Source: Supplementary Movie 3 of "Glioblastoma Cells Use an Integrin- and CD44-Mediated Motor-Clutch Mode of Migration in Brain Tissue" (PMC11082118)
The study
The authors plate human glioblastoma cells on 300 µm coronal slices of normal adult mouse brain, let them infiltrate overnight, and film them inside the tissue to test which of several proposed mechanisms of cell migration they use.

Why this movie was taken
It is an example of a U251 cell (a high-passage human glioblastoma line) migrating in contact with a blood vessel; no drug treatment is mentioned. U251 cells are green (the stable line used expresses GFP-actin). Magenta is fluorescent isolectin B4, which stains the vasculature; the authors note microglia also appear in magenta in other movies of this set. Single panel; swept-field confocal, 20x objective, shown as maximum projections of z-stacks (typically 8-9 planes 10 µm apart). One frame every 10 min, clock printed from 0 to 280 min. Scale bar 50 µm (label partly hidden by a bright cell).

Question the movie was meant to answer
As a cell migrates along a vessel, does the vessel move or deform near the cell's leading edge, and if so, in which direction relative to the cell?

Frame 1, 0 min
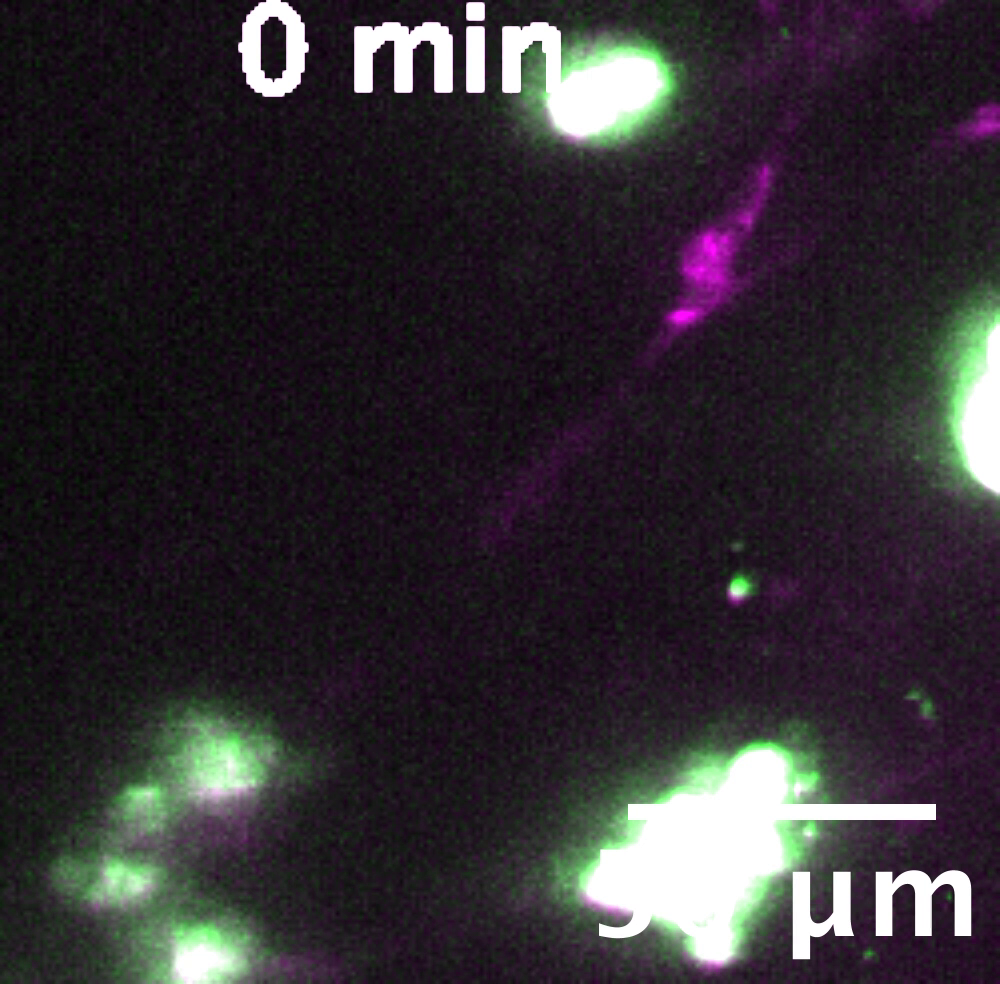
Human U251 glioblastoma cells are sitting in living mouse brain slice among capillaries, which in the brain offer invading tumour cells a continuous track of endothelium and basement membrane. A cell that grips this track with adhesions and pulls with actin and myosin should draw a compliant vessel toward itself ahead of its leading edge. A cell that advances by pushing, through protrusion or swelling, should displace the vessel away or aside. The vessel therefore serves as a built-in force sensor.

At this start, isolectin B4 outlines a thin, fairly straight vessel running obliquely between the tumour cells, faint along much of its length. It carries one bright swelling, roughly 10 µm wide, with tapered ends. This could be an endothelial bulge, but isolectin also labels microglia, so a microglia or perivascular macrophage lying on the vessel is possible too. A second vessel at the tissue edge of view slopes in toward the swelling and may belong to the same capillary network.

The GFP-actin cells are mostly compact: one is rounded near the upper vessel, one is at the tissue edge of view, and a lobed mass, perhaps several cells, lies away from it. Dimmer cells lie roughly in line with the vessel, about 45-50 µm beyond its faint lower end. None shows a clear process along the vessel, and saturation hides their internal actin. With no earlier frame, this is the vessel's reference shape, not proof that it is unloaded.

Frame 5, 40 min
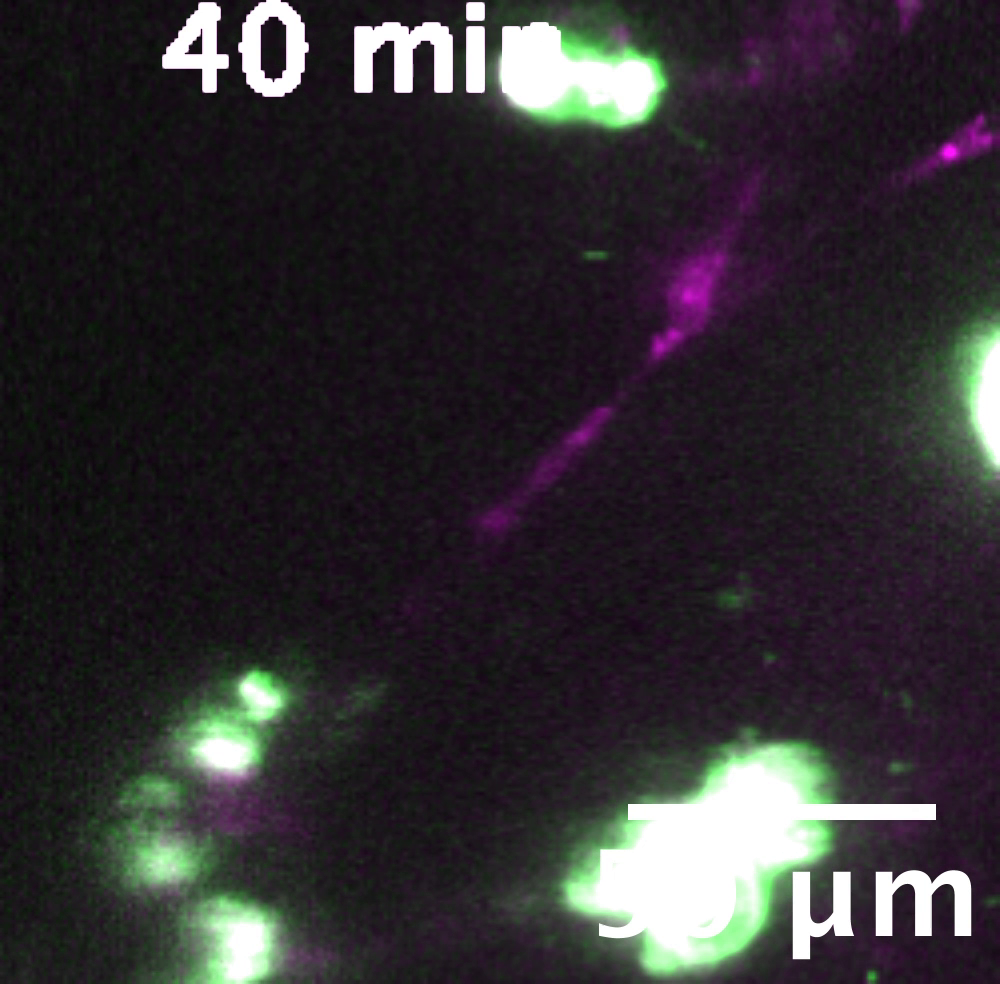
The U251 cell nearest the vessel's faint lower end is polarising toward it. Its diffuse GFP-actin first becomes compact and bright, then the cell lengthens along the vessel's axis by 30 min. At 40 min it is an hourglass, with a small actin-rich lobe in front and a larger body behind. Probably a protrusion has gone ahead while the contractile cortex narrows the waist, perhaps at a tight gap in the tissue. Unequal division or fragmentation remains possible. Ahead of it, a faint actin wisp advances about 9 µm along the same line between 10 and 40 min, as a thin leading process would, but no continuous link is visible.

The isolectin-positive swelling shifts a few micrometres toward this cell, mostly in the first 10 min and before the cell elongates. Nearby debris drifts slightly the same way and the vessel's lower end stays nearly in place, so this is not yet evidence of pulling. The vessel stays straight, with no clear sideways push either.

Elsewhere, the upper cell stretches into two lobes, and the large mass rounds out a new actin-rimmed lobe.

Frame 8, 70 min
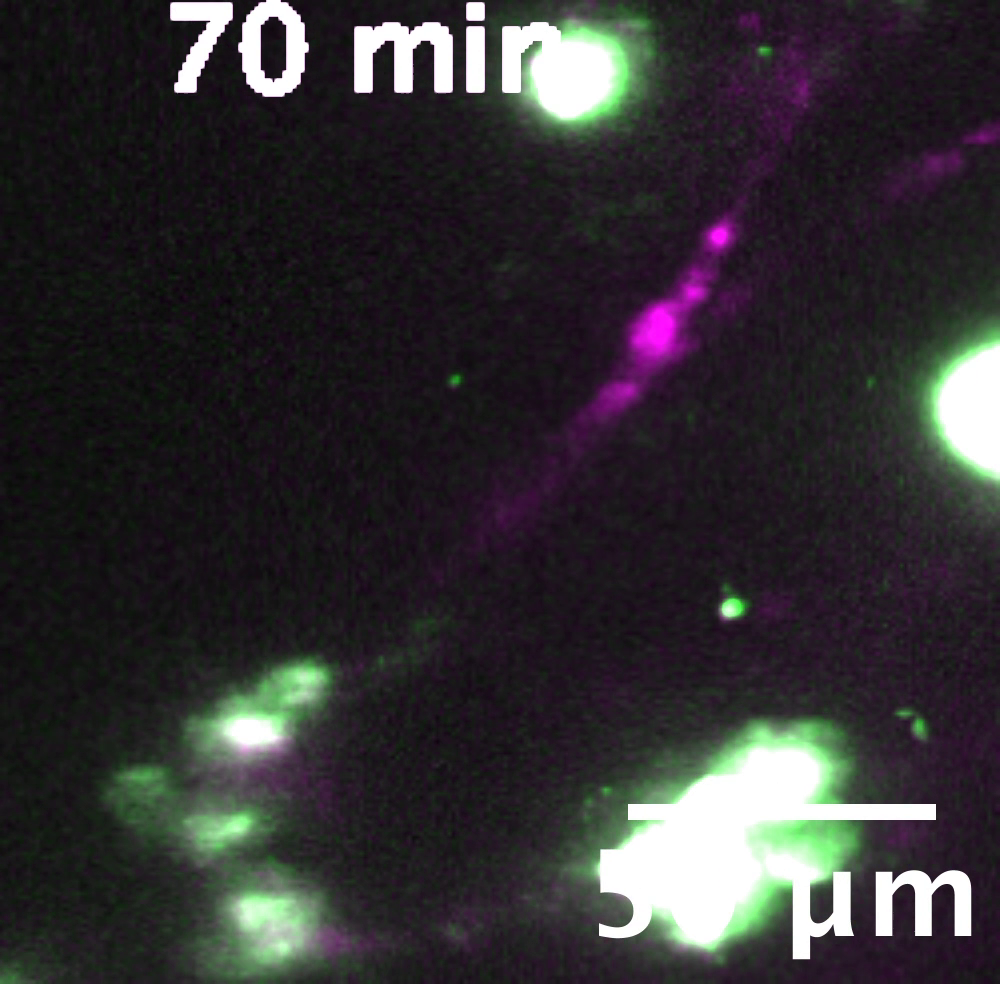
The U251 cell is reaching for the vessel with a thin leading process, while its body follows more slowly. The faint GFP-actin wisp now joins almost continuously to the front lobe, confirming the link that was only suspected at 40 min. Its tip advances steadily along the vessel's axis, about 15 µm in 30 min, while the front lobe and body gain roughly 5-7 µm. Both lobes advance together, as one stretched cell would, but two cells or pieces on the same track could do so too.

Over the same period, faster after 50 min, the isolectin-positive swelling and a bright spot below it move about 8-9 µm toward the cell. Debris shifts only 1-2 µm, so slice drift alone is unlikely. The neighbouring vessel, which slopes in toward the swelling, moves with it, about 4 µm each by 60 min; a focus change at 70 min then hides its further path. Shared movement suggests that a stretch of the capillary network is displaced, and the direction fits pulling rather than pushing, probably actomyosin traction through adhesions. But the vessel's faint lower end barely moves; it may be only where the vessel leaves focus, or the swelling may be a microglia crawling on the vessel.

The upper cell retracts its lobes and rounds up.

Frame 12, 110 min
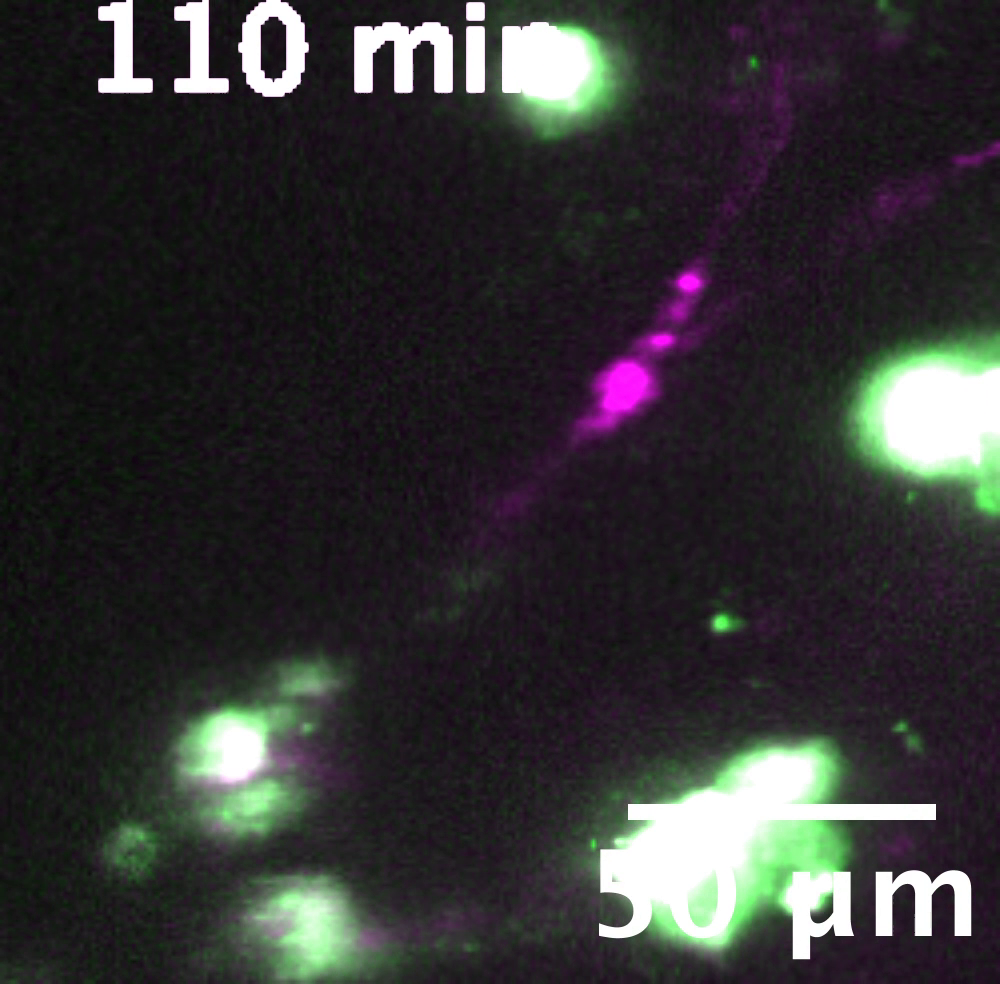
The U251 cell keeps extending its leading process while its rear fails to follow. The tip advances about 8-10 µm and now reaches the vessel's faint lower end. Meanwhile the front lobe dims and barely moves, and the cell body rounds, brightens and slips back a few micrometres, roughly with tissue drift. Protrusion has probably outrun rear contraction, though the link between lobe and tip is faint again. A dimmer neighbour moves up against the body.

The isolectin-positive swelling and the bright spot above it move another 9-10 µm toward the cell, against about 3 µm for debris, mostly by 90 min, then nearly stall. The neighbouring vessel advances a few micrometres and pauses at about the same time, and the upper vessel curves, so at least part of the walls seems displaced, which fits pulling and not pushing. Yet the faint segment between swelling and tip does not follow; it shortens. Traction from the tip should carry that segment along too, so out-of-focus attachment or a crawling microglia, whose trailing and leading ends can shorten, remains possible.

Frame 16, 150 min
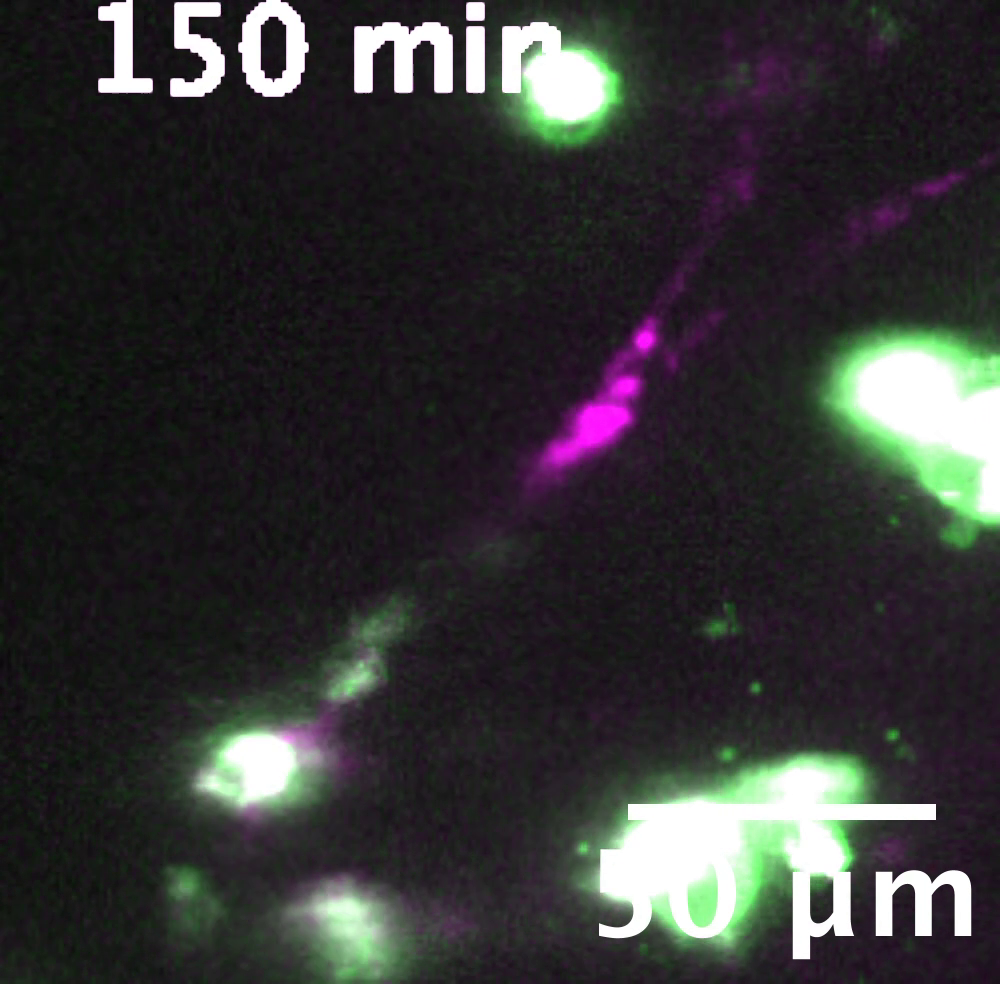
The U251 cell now sends its front lobe along its thin leading process, probably as actin and cytoplasm fill the path already opened. The lobe becomes an elongated strand whose front gains about 14 µm toward the vessel. The faint tip gains less, and the body moves sideways with its neighbours, so the cell stretches rather than translocates.

The isolectin-positive swelling moves about 8 µm toward the cell and draws out into a taper pointing at it. The bright spot at its far end waits until 130 min, then covers most of its 12 µm, while the upper vessel straightens as if tightened. This still fits pulling, not pushing. The neighbouring vessel also shifts, by up to 6-7 µm and likewise mostly after 130 min, while debris moves only 1-2 µm. Either traction spreads through connected vessels and matrix, or this part of the slice deforms as a whole. Against pure wall displacement, the bright spots bunch closer together and slip past a faint adjacent isolectin strand that shifts only about 3 µm. A microglia extending its front and retracting its rear would do this too.

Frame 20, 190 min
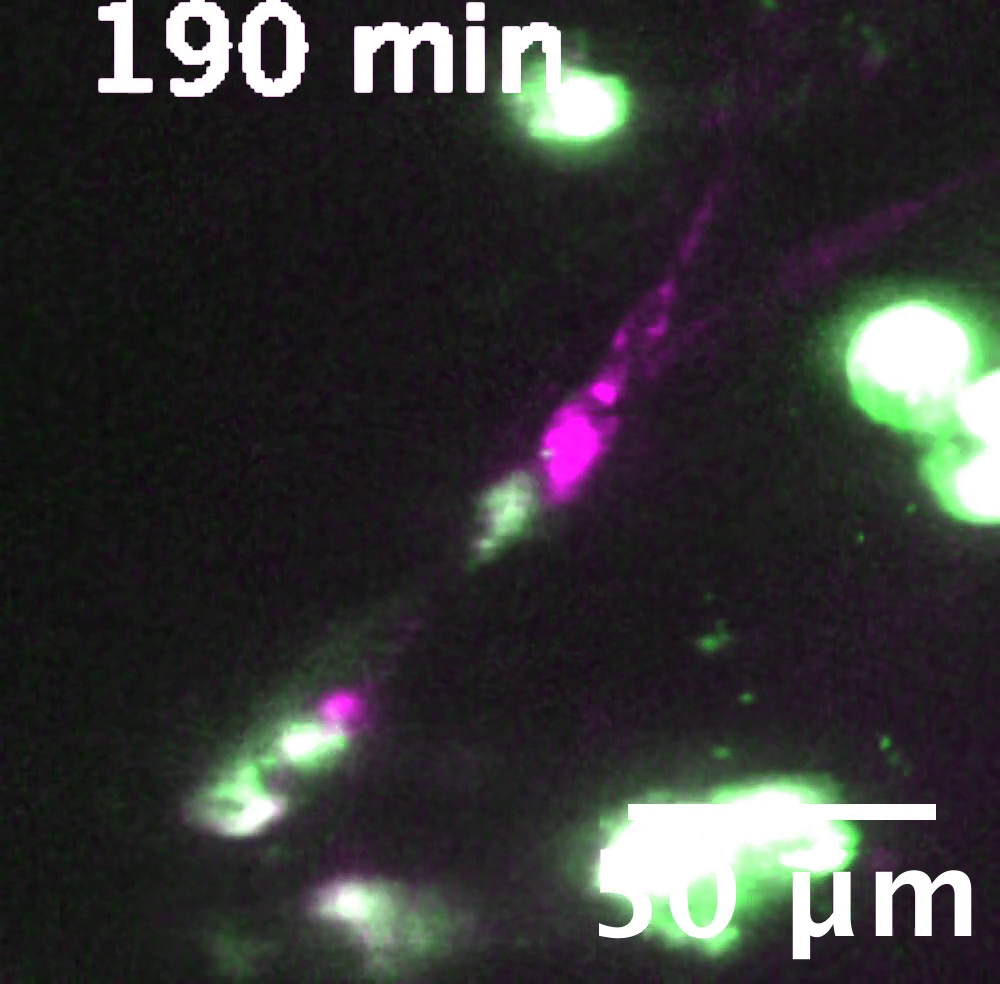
The U251 cell's front lobe stops stretching and now travels as a unit. It moves about 30 µm along the path of the leading process, mostly by 180 min, and ends against the isolectin-positive swelling. Its rear comes forward as fast as its middle and it shortens into a compact piece, probably by actomyosin contraction at its back. The body stays behind and elongates into two lobes, while a small isolectin-positive patch at its front brightens severalfold. Only faint signal spans the roughly 30 µm gap, so the lobe may be a separate cell or a fragment.

The swelling advances another 5-6 µm, mostly by 160 min and beyond the 1-2 µm of debris drift, then stalls. Its taper blunts and its near end draws back about 3 µm as the lobe arrives, though overlap with the lobe may exaggerate this. The bright spot behind it closes another 11 µm, and the upper vessel becomes beaded as its material seems to slide toward the cell. The neighbouring vessel moves about 6-7 µm the same way, also mostly by 170 min. This fits pulling on connected vessels, with no bodily displacement away on contact. A microglia gathering in its rear remains possible for the swelling, but would not by itself explain the neighbouring vessel's movement; shared tissue deformation could.

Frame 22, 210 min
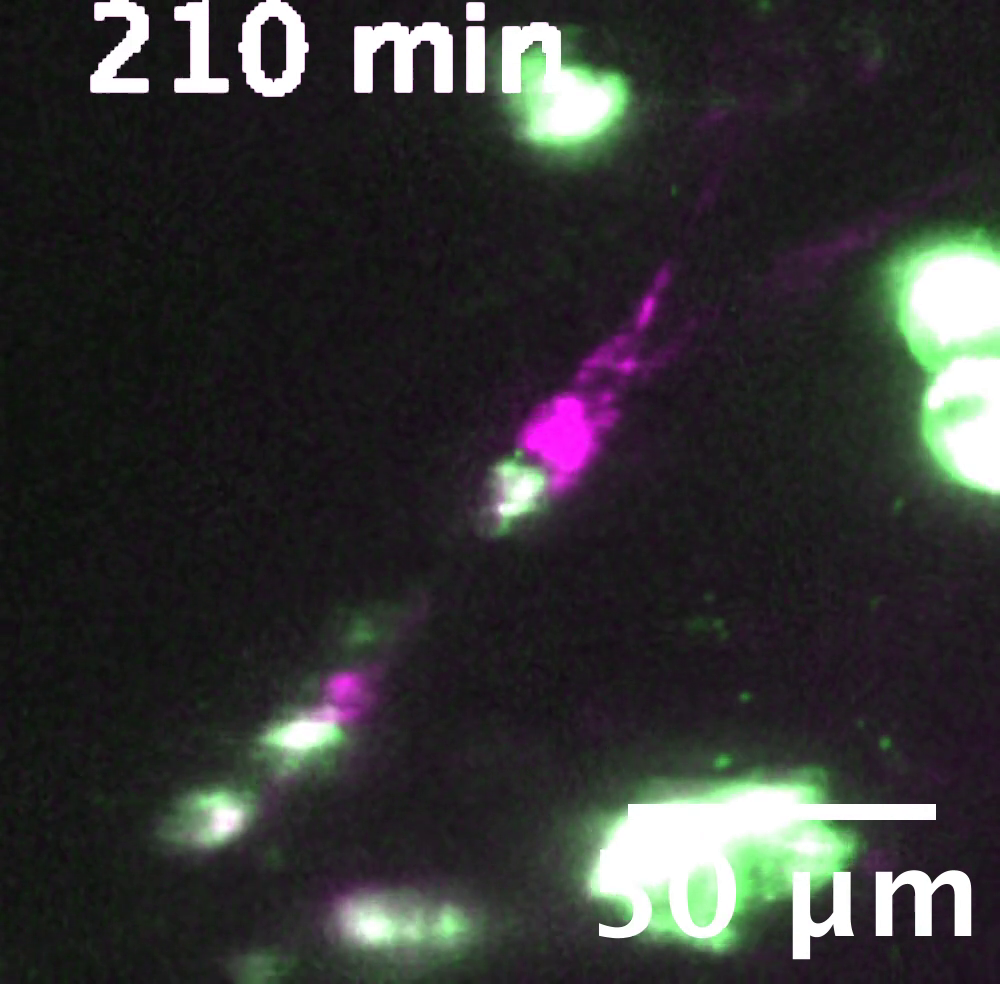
The compact U251 lobe keeps advancing but no longer draws the isolectin-positive swelling toward it. Its rear comes in about 5-6 µm and its front gains about 3 µm, so it rounds up against one flank of the swelling, probably by rear contraction. The swelling's lower tip stays nearly in place, while its middle broadens and shifts about 2 µm, partly away from the lobe. That is too small to call a push.

The swelling's trailing strand shortens by roughly 15 µm, in both 10 min steps, into a fine mesh of processes, and the bright spot behind it merges with the swelling. A faint straight strand remains along the old path. A microglia gathering its processes fits this mesh well, and could sit on a vessel that was itself displaced earlier, since the neighbouring vessel had moved in step with the swelling. A distorted capillary remains possible.

Behind, the two lobes of the body separate by a visible gap as the rear one slips back about 5 µm. A neighbour had come up against this body by 110 min, so two cells parting is the simplest reading, with division or fragmentation still possible.

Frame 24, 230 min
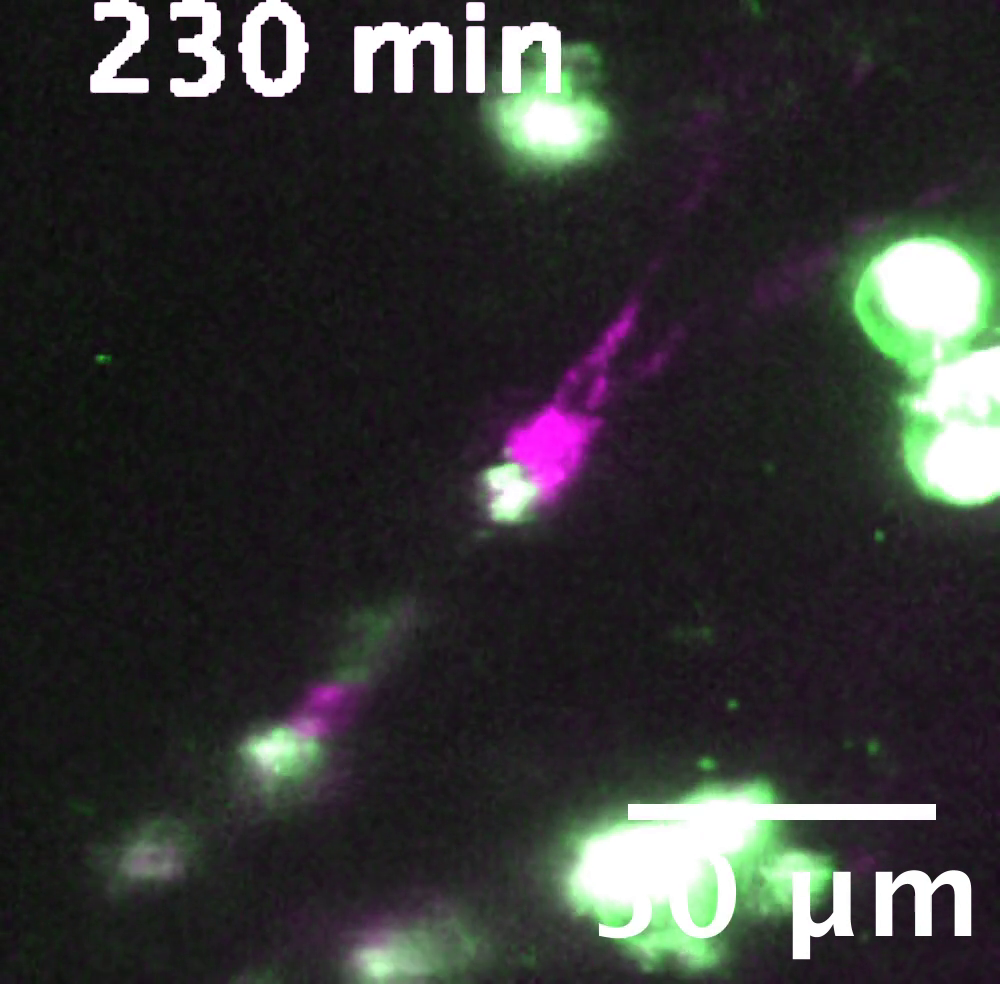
The U251 lobe has stalled against the isolectin-positive swelling, with no force-driven displacement visible between them. Its rear still draws in as it rounds up, probably cortical contraction without new forward protrusion. The swelling moves about 2 µm back toward the tumour cells, no more than nearby debris, so the contact shows neither a clear pull nor a push.

Behind the swelling, the bright trailing strand shortens by another 6-8 µm, mostly after 220 min, and its mesh gathers into a two-pronged fork. A faint strand remains along the path beyond it. This fits a microglia retracting its processes, but the neighbouring vessel, now dimming, still shifts about 5 µm the same way, so the vessels may not be at rest and a deforming capillary wall is not excluded.

Farther back, the rear lobe dims and moves about 12 µm away, faster after 220 min, while its partner slips back only 4-5 µm. Unequal motion exceeds simple drift and favours two cells or fragments parting over one stretching body, although dimming could mean it is leaving focus.

